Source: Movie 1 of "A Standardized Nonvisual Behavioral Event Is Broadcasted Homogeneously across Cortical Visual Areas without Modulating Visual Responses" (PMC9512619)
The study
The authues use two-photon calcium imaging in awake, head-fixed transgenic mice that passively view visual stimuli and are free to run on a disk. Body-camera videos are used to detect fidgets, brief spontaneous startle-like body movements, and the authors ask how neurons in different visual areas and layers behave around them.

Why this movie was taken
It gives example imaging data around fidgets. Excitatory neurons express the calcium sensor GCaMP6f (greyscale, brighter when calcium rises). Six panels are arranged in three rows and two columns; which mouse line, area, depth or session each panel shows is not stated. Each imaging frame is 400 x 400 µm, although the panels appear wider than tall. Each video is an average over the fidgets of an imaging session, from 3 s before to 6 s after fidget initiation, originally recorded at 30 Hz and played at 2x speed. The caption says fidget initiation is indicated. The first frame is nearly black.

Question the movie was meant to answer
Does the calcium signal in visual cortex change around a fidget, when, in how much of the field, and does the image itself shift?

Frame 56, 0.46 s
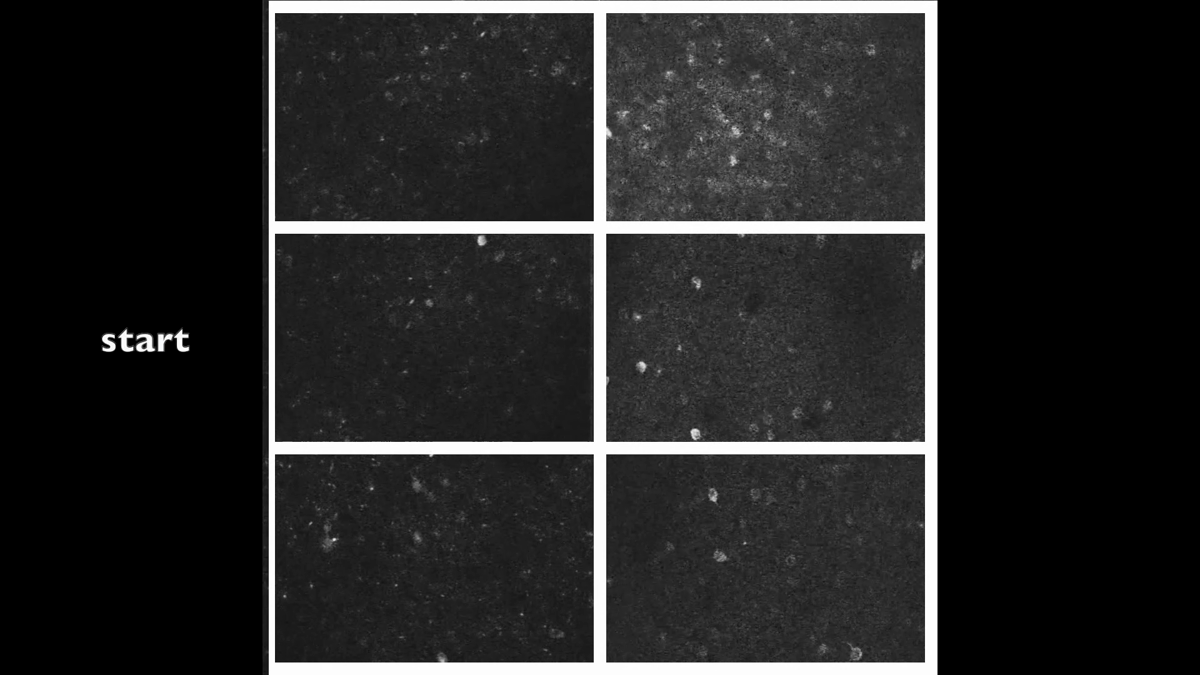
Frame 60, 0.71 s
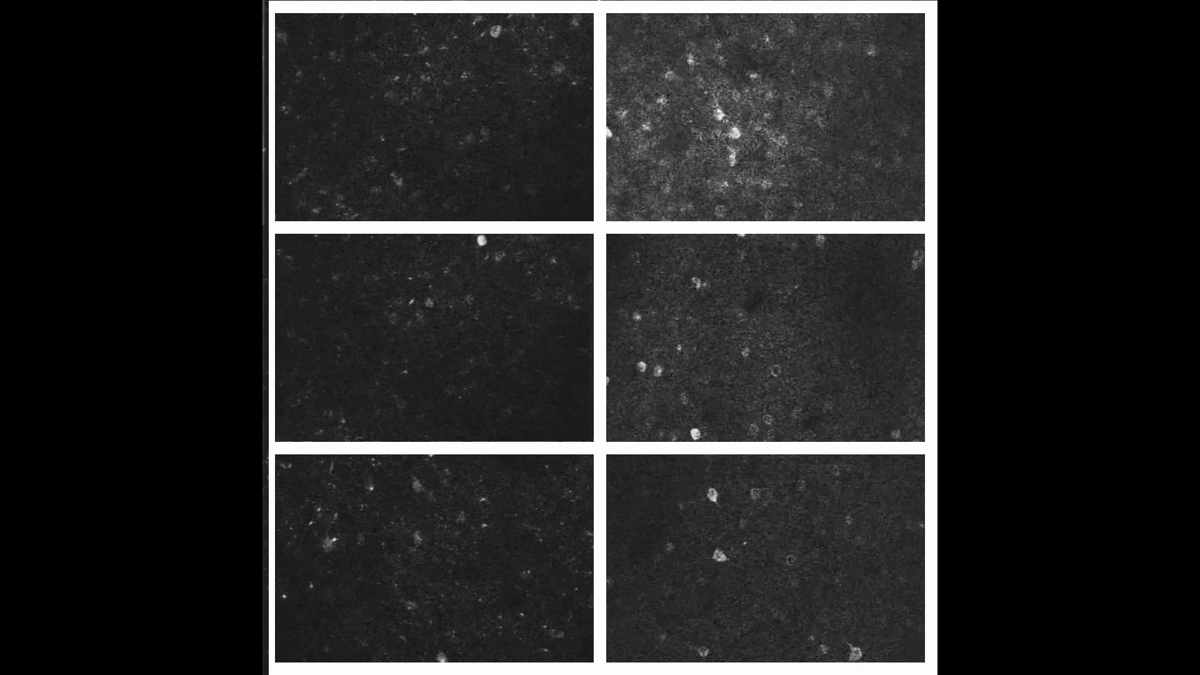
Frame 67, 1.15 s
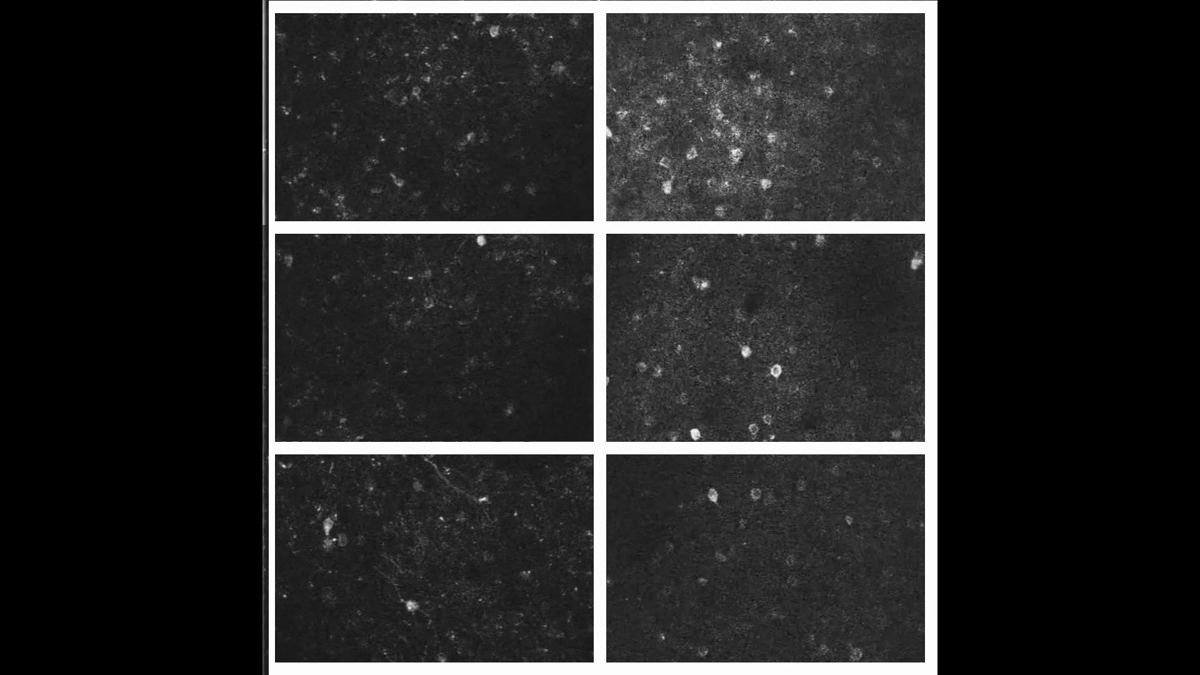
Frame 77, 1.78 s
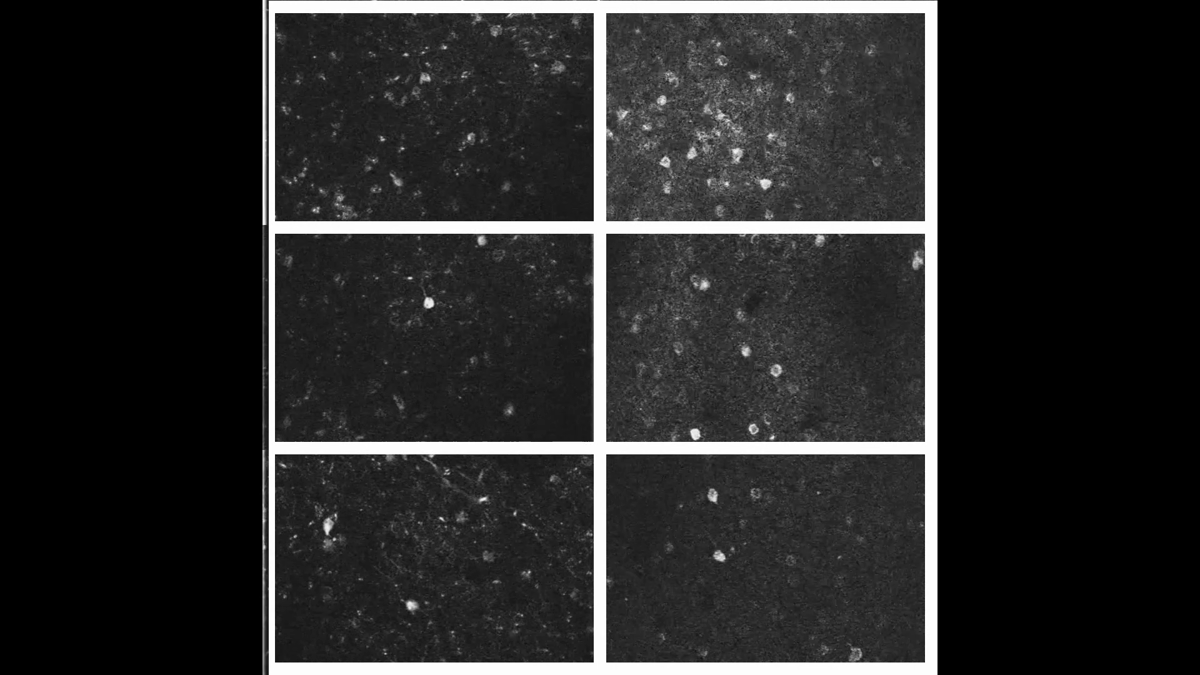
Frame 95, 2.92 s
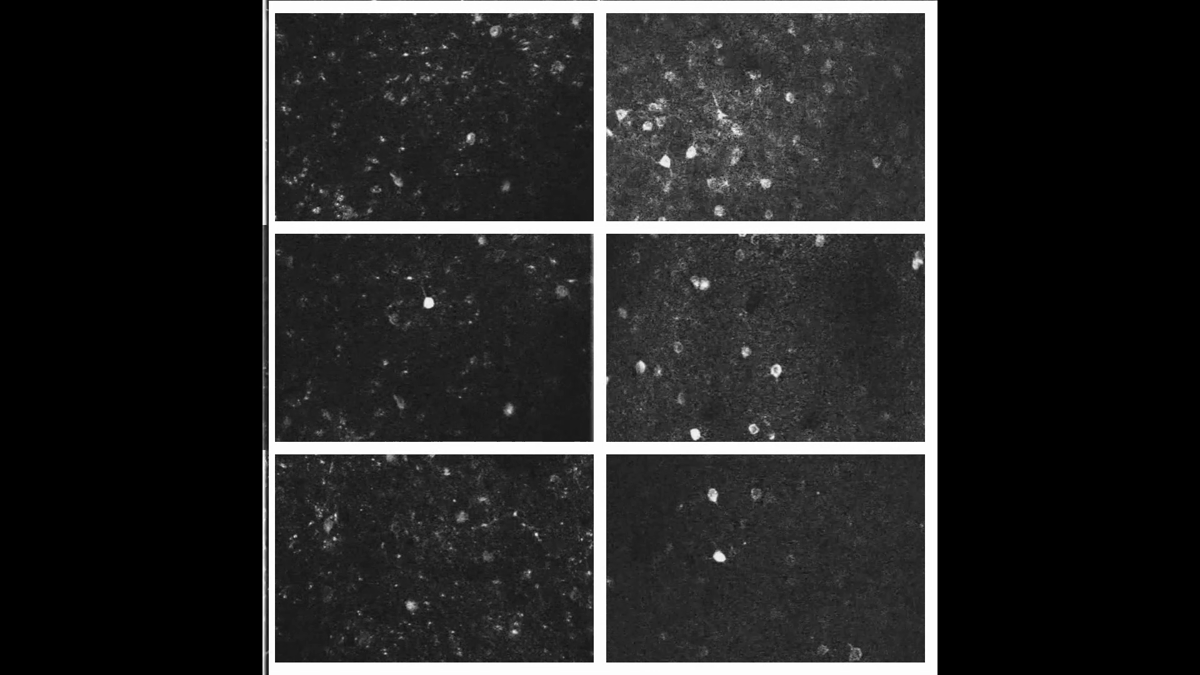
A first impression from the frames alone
Apparently the same tissue gives a strong declining response in one average and a slow growing one in the other. Seen: the two fields share a cell layout, yet the upper one brightens early and widely, then declines, while the middle one lags and keeps rising. Inference: the response to a fidget may depend on session, stimulus, engagement or adaptation rather than on fixed wiring. A display gain change could alter size but not easily the time course.

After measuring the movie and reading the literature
Same brain cells, two different fidget time courses
Two of the six example panels show the same patch of mouse visual cortex, yet after a fidget most of the measured spots brighten and then fade in one average, while in the other they respond more weakly and typically stay level.

First, what cannot be tested: the panels carry no trial counts, session labels or behaviour, and only one of 15 panel pairs shares tissue. This is one average against one.

When a head-fixed mouse fidgets, many visual-cortex neurons brighten for seconds. The first reader suspected that the upper-left and middle-left panels show the same tissue behaving differently. The tissue is the same: the images correlate at 0.77, against at most 0.14 for any other pair, and match even in pre-fidget frames.

I measured 65 matched spots. Between 2 s and 5-6 s, 54 of 65 decline in the upper average and 27 of 65 in the middle; in 54 of 65 the change is more negative in the upper. The result survives spatial-block resampling and choosing spots from pre-fidget frames alone (65 of 82). Neuropil shows the same contrast. Two parts of the original wording are weaker. 'Growing' fits 23 of 65 middle-panel spots, and five carry 80% of the growth. The 0.37 s lag belongs to the population mean; spot by spot it is 22 later and 18 earlier of 40. Baselines match, drift is negligible, and scaling plus delaying the upper response leaves a late misfit.

Strong responders in one average tend to be strong in the other (rho 0.46-0.55), but their individual time courses are barely conserved. So the time course here was not fixed by which tissue was imaged. That is what is seen; why is untested.

Each site was imaged in three sessions with different stimuli, so two sessions of one site is the natural inference. Fidgets are frequent and vary between sessions, so repeated fidgets, running or longer arousal could sustain the signal. Few-trial averaging is nearly as serious. Engagement and adaptation have no direct evidence.

All six figure files offered were opened. The paper plots both shapes, as phasic and active classes of neurons (Fig. 3), but in what I read never compares a neuron's fidget response between sessions. The nearest paper opened, PMC5289925, finds running modulation largely stable over 14 days in tracked cells. What remains new is a single unreplicated example with a different movement and a difference in time course: an example of a known kind.

The deciding test uses the matched ROIs: keep isolated fidgets matched for size, running, pupil and stimulus, and ask whether phasic and active labels persist between sessions as well as between split halves of one.

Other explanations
1. Few-trial sampling, about 30%: each panel averages an unknown number of fidgets. For: spot and block intervals do not cover variation between trials, which all spots share; growth is concentrated in five spots. Against: pre-fidget changes over 1.5 s are smaller (4.5-5.3 rms, against 13.5-17.0 over about 3.5 s afterwards), but the intervals differ and large responses vary more, so this is weak evidence.
2. Stimulus context as sole cause, about 10%. For: sessions use different stimuli and fidget rate is higher during gratings. Untestable here.
3. Adaptation, learning or drift over days, about 3%. The paper finds no significant effect of session number on fidget frames, but that is behaviour, not neural response.
4. Onset-detection jitter: could produce the population lag and blunted rise, not a plateau against a decline. Contributory only.
5. Display gain, movement, focus, about 2%: gain plus delay leaves a late misfit, baselines match and in-plane drift is at most 0.1 px. A small depth difference between visits could change individual spots; depth itself was not measurable.

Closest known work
Nearest, PMC5289925 (opened): same V1 cells imaged 14 days apart; locomotion correlation largely stable (r = 0.64, n = 383), with systematic shifts in weakly responding cells. Same: behavioural modulation of tracked cells across sessions. Differs: running not fidgets, strength not time course, behaviour balanced by subsampling. What is left as new: one unreplicated same-field example in which the post-fidget time course differs.
PMC9481246 (opened, passages): changes in behavioural state contribute to apparent drift of visual responses. Differs: electrophysiology, blocks, no fidgets.
PMC5030095 (opened, passages): locomotion responses depend on sensory context. Differs: running; darkness against visual stimulation.
PMC9905016 (opened, passages): small body movements, some startle-like, predict one-dimensional V1 activity. Differs: sound-evoked; the passages read give no session comparison.
PMC10506534 (opened, passages): saccade-responsive cells in Allen data; no same-neuron session comparison in the passages matched.
PMC8397766, PMC8376248 (abstracts only): stability across sessions, not movement-aligned.
No paper comparing fidget time courses of the same cells between sessions was found in eight searches of titles and abstracts.

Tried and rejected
Chance or mirror resemblance of the fields: rejected. Gain alone or gain plus delay: leaves a late misfit. Drift, baseline offset, saturation: rejected. Spot-selection bias: rejected, pre-fidget spots give the same direction (65 of 82). Upper decline due to a few bright cells: rejected, survives dropping the 10 brightest (15.9 to 7.7). Continued rise of most middle-panel spots: not supported (23 of 65). Lag as a property of individual spots: weak (22 later, 18 earlier of 40). Uniformity across space: in a coarse six-block split, two blocks do not decline in the upper panel and one declines in the middle. Replicate pair: none. Could not be run: split by trial, running, pupil or stimulus.

